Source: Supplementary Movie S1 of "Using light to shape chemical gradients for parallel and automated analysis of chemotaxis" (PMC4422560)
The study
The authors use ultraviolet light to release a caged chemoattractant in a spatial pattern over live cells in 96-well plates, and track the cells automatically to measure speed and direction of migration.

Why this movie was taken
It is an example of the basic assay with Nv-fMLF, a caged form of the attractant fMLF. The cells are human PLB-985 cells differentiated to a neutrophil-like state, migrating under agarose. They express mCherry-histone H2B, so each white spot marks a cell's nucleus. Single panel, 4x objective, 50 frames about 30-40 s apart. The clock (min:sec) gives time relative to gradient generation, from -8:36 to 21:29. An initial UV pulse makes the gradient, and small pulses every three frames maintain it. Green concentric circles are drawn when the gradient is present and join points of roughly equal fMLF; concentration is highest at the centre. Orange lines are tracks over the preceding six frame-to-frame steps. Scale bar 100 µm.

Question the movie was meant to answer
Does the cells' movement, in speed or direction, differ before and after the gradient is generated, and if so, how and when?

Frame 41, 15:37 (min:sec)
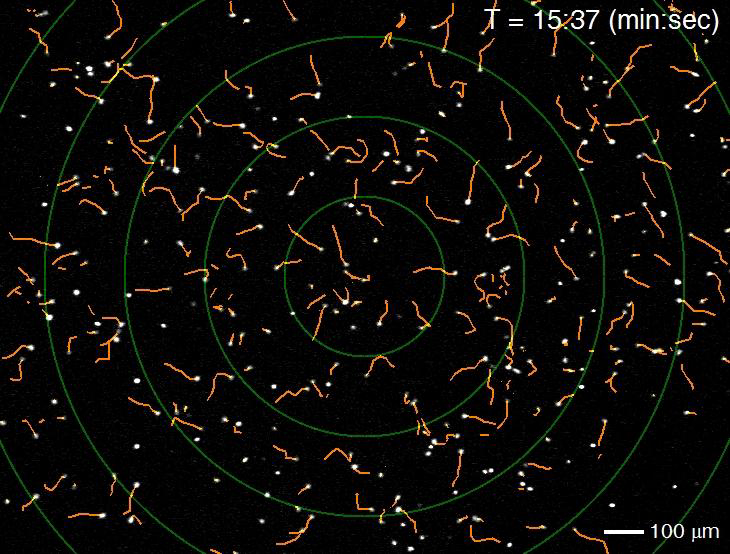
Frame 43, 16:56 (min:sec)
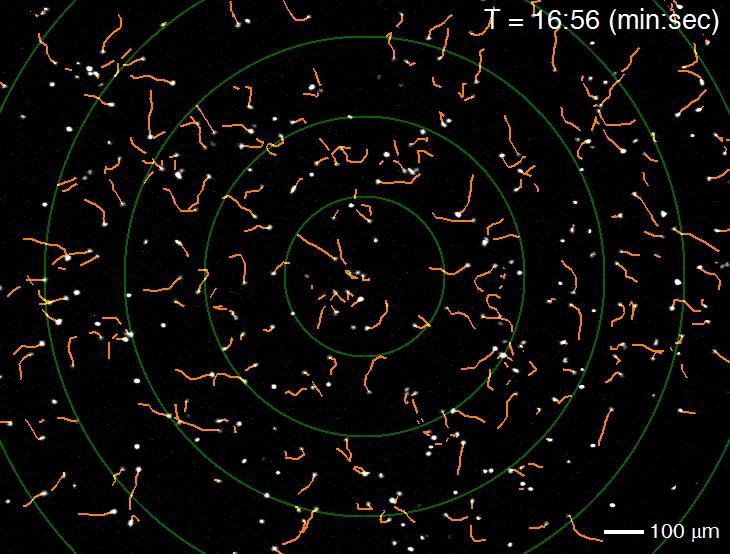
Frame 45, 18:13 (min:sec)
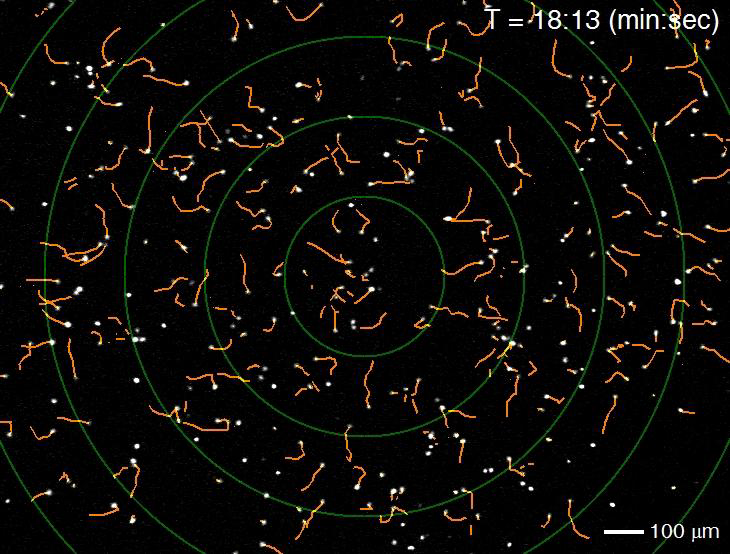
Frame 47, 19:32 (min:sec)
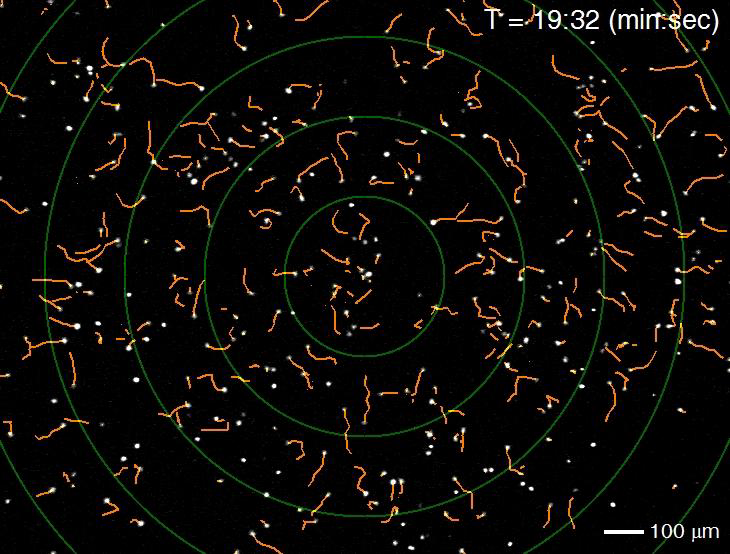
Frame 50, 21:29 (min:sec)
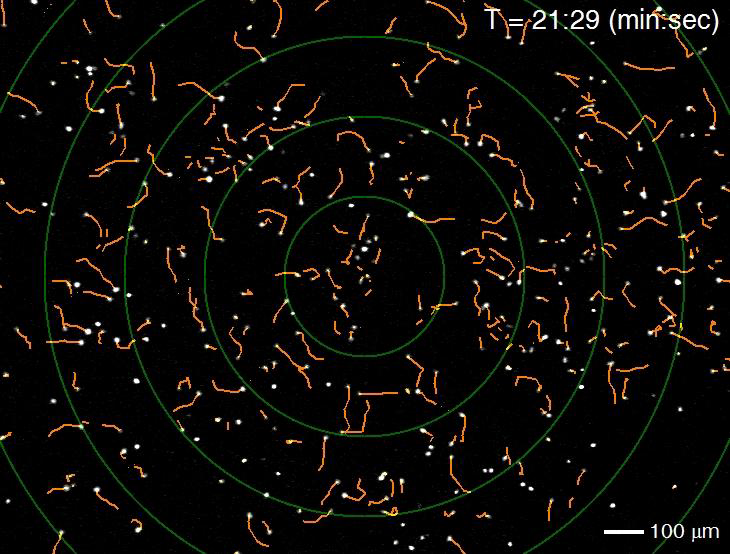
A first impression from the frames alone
Off-centre, swarm-like gathering of cells that grows late under a maintained fMLF gradient. Seen: a patch holding at most one nucleus until about 15 min has about five at 16:56 and about ten at 21:29. Cells enter from several sides. Most are inward runners, but at least one came outward from nearer the centre, and others curl back on reaching it. The imposed gradient alone should not make cells converge so far from its centre or draw cells down the slope. Established knowledge: stimulated neutrophils can release LTB4, and neutrophil-like lines can swarm. Inference: a local secondary attractant may compete with uncaged fMLF. Chance, crowding, a surface defect or a gap under the agarose remain possible.

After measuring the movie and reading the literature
Late off-centre cell cluster, consistent with chance crowding
In one movie a crowd of eight or nine migrating immune-like cells forms away from the attractant's centre, but reshuffled versions of the same tracks often make crowds this big, so it does not show that the cells are calling each other.

The deciding tests (LTB4 blockade, an LTB4 readout, replicate fMLF wells) cannot be run on this material, and the chance test that could be run came out against a special gathering. What follows concerns one patch in one movie.

These neutrophil-like cells speed up and run toward the uncaged fMLF. The question is whether some also gathered at a second, unplanned place.

A gathering is seen. Within 75 µm of a point about 450 µm up and left of the gradient centre there is one nucleus in every frame to frame 40, five at 16:56 and eight at 21:29, after excluding drawn tracks that fooled my first two detectors. Of seven entrants that can be traced, four ran inward, one crossed sideways, one had never moved, and one walked about 170 µm outward. Ending that far out is rare: 2 of 106 comparable tracks end more than 50 µm further out. But this cell pauses and then goes on outward through the patch.

Is this more than crowding? The patch has the largest late growth in the field, but another site grows almost as much, and a denser patch existed before any attractant. Shuffled tracks give growth as large somewhere in 16% or 27% of runs, depending on the shuffle. At the patch itself swapped paths never matched it in 150 runs, though the place was chosen afterwards. Convergence beyond inward drift is unremarkable field-wide in each half of the late period and borderline over the whole (p 0.067; local p 0.033), with the maximum beside the patch. That test is weak: planted convergence of 1 px per step was found 0 of 8 times, and 2 px per step 3 of 8. Swarming is therefore unproven, not excluded.

The cause is untested. LTB4 relay in this cell line under agarose is known (PMC8262914) and related cells swarm to particles, so a secondary attractant is plausible. A gap or sticky spot is also possible: two of seven patch nuclei were dim at frames 43 and 46, but none of nine at frame 50. Only nuclei are visible. The ATP movie is too compressed to count.

The paper's text does not mention such a cluster, and the plots I viewed are averages; Figs 3-5 and S3-S7 I know only by caption. Its tracker discards steps between close neighbours, so its statistics would tend to miss crowds.

I commit to chance crowding at about 75%. A useful follow-up is blind scoring of many replicate wells for late off-centre clusters, with and without LTB4 blockade.

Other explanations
1. Local secondary attractant such as LTB4: about 12%. FOR: the outward cell (1 of 7 traceable entrants) and the sideways one; borderline full-window convergence; PLB-985 cells release LTB4 on fMLP (PMC8262914). AGAINST: growth not beyond shuffles field-wide; frames 44-50 alone show no field-wide convergence (p 0.98, weak test); the outward cell passes on through. No LTB4 measurement or block.
2. Surface or agarose feature (gap, debris, height change): about 8%. FOR: 2 of 7 patch nuclei dim at frames 43 and 46 against 7-7.5% elsewhere, several of them brief (tracks 662, 724, 760, 777); a similar speckled cluster at lower right. AGAINST: 0 of 9 dim at frame 50 (9.6% elsewhere). No transmitted-light image.
3. Tracking or overlay artefact alone: about 5%. FOR: leftover trails inflate the look. AGAINST: 8-9 nuclei remain after overlay is excluded.
A whole-field brightness change is unlikely as the cause: bright nuclei change only from about 229 to 251.

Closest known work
PMC8262914 (opened in passages), the nearest: differentiated PLB-985 cells and neutrophils under agarose in fMLP gradients release LTB4 in exosomes and relay it to neighbours. Same cell line and similar assay; differs in showing relay along the gradient with inhibitors and knockdowns, not an off-centre cluster. What would be left as new is only the off-centre, target-free place of one patch, and that is not shown to exceed chance.
PMC7804120 (opened in passages): HL-60 neutrophil-like cells swarm to zymosan clusters, with smaller, disorganized swarms. Differs in having a particle target and no competing fMLF gradient.
PMC5789854 (opened in passages): neutrophils converge on fMLF and LTB4 sources in mazes; fMLF convergence depends on LTB4 synthesis. No off-source cluster in the passages read.
PMC7372224 (not opened; abstract): LTB4-driven clusters at tissue wounds.
PMC11201259 (not opened; abstract): fMLP and ATP promote neutrophil LTB4 synthesis.
PMC7781602 (not opened; abstract): theory of diffusive relays.

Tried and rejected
Two detectors rejected for counting orange track and green ring pixels. A first shuffle run returned nothing and was rerun. Pseudo-patch percentiles looked strong (frames 37-43, 97th-100th at 100-200 µm; frames 44-49, 84th-96th), but the patch had been picked for its growth, so a field-wide maximum test was used; planted controls showed that test to be weak. Counting in S2 failed. Dimness as a lasting feature of the patch: seen at frames 43 and 46, absent at frame 50.

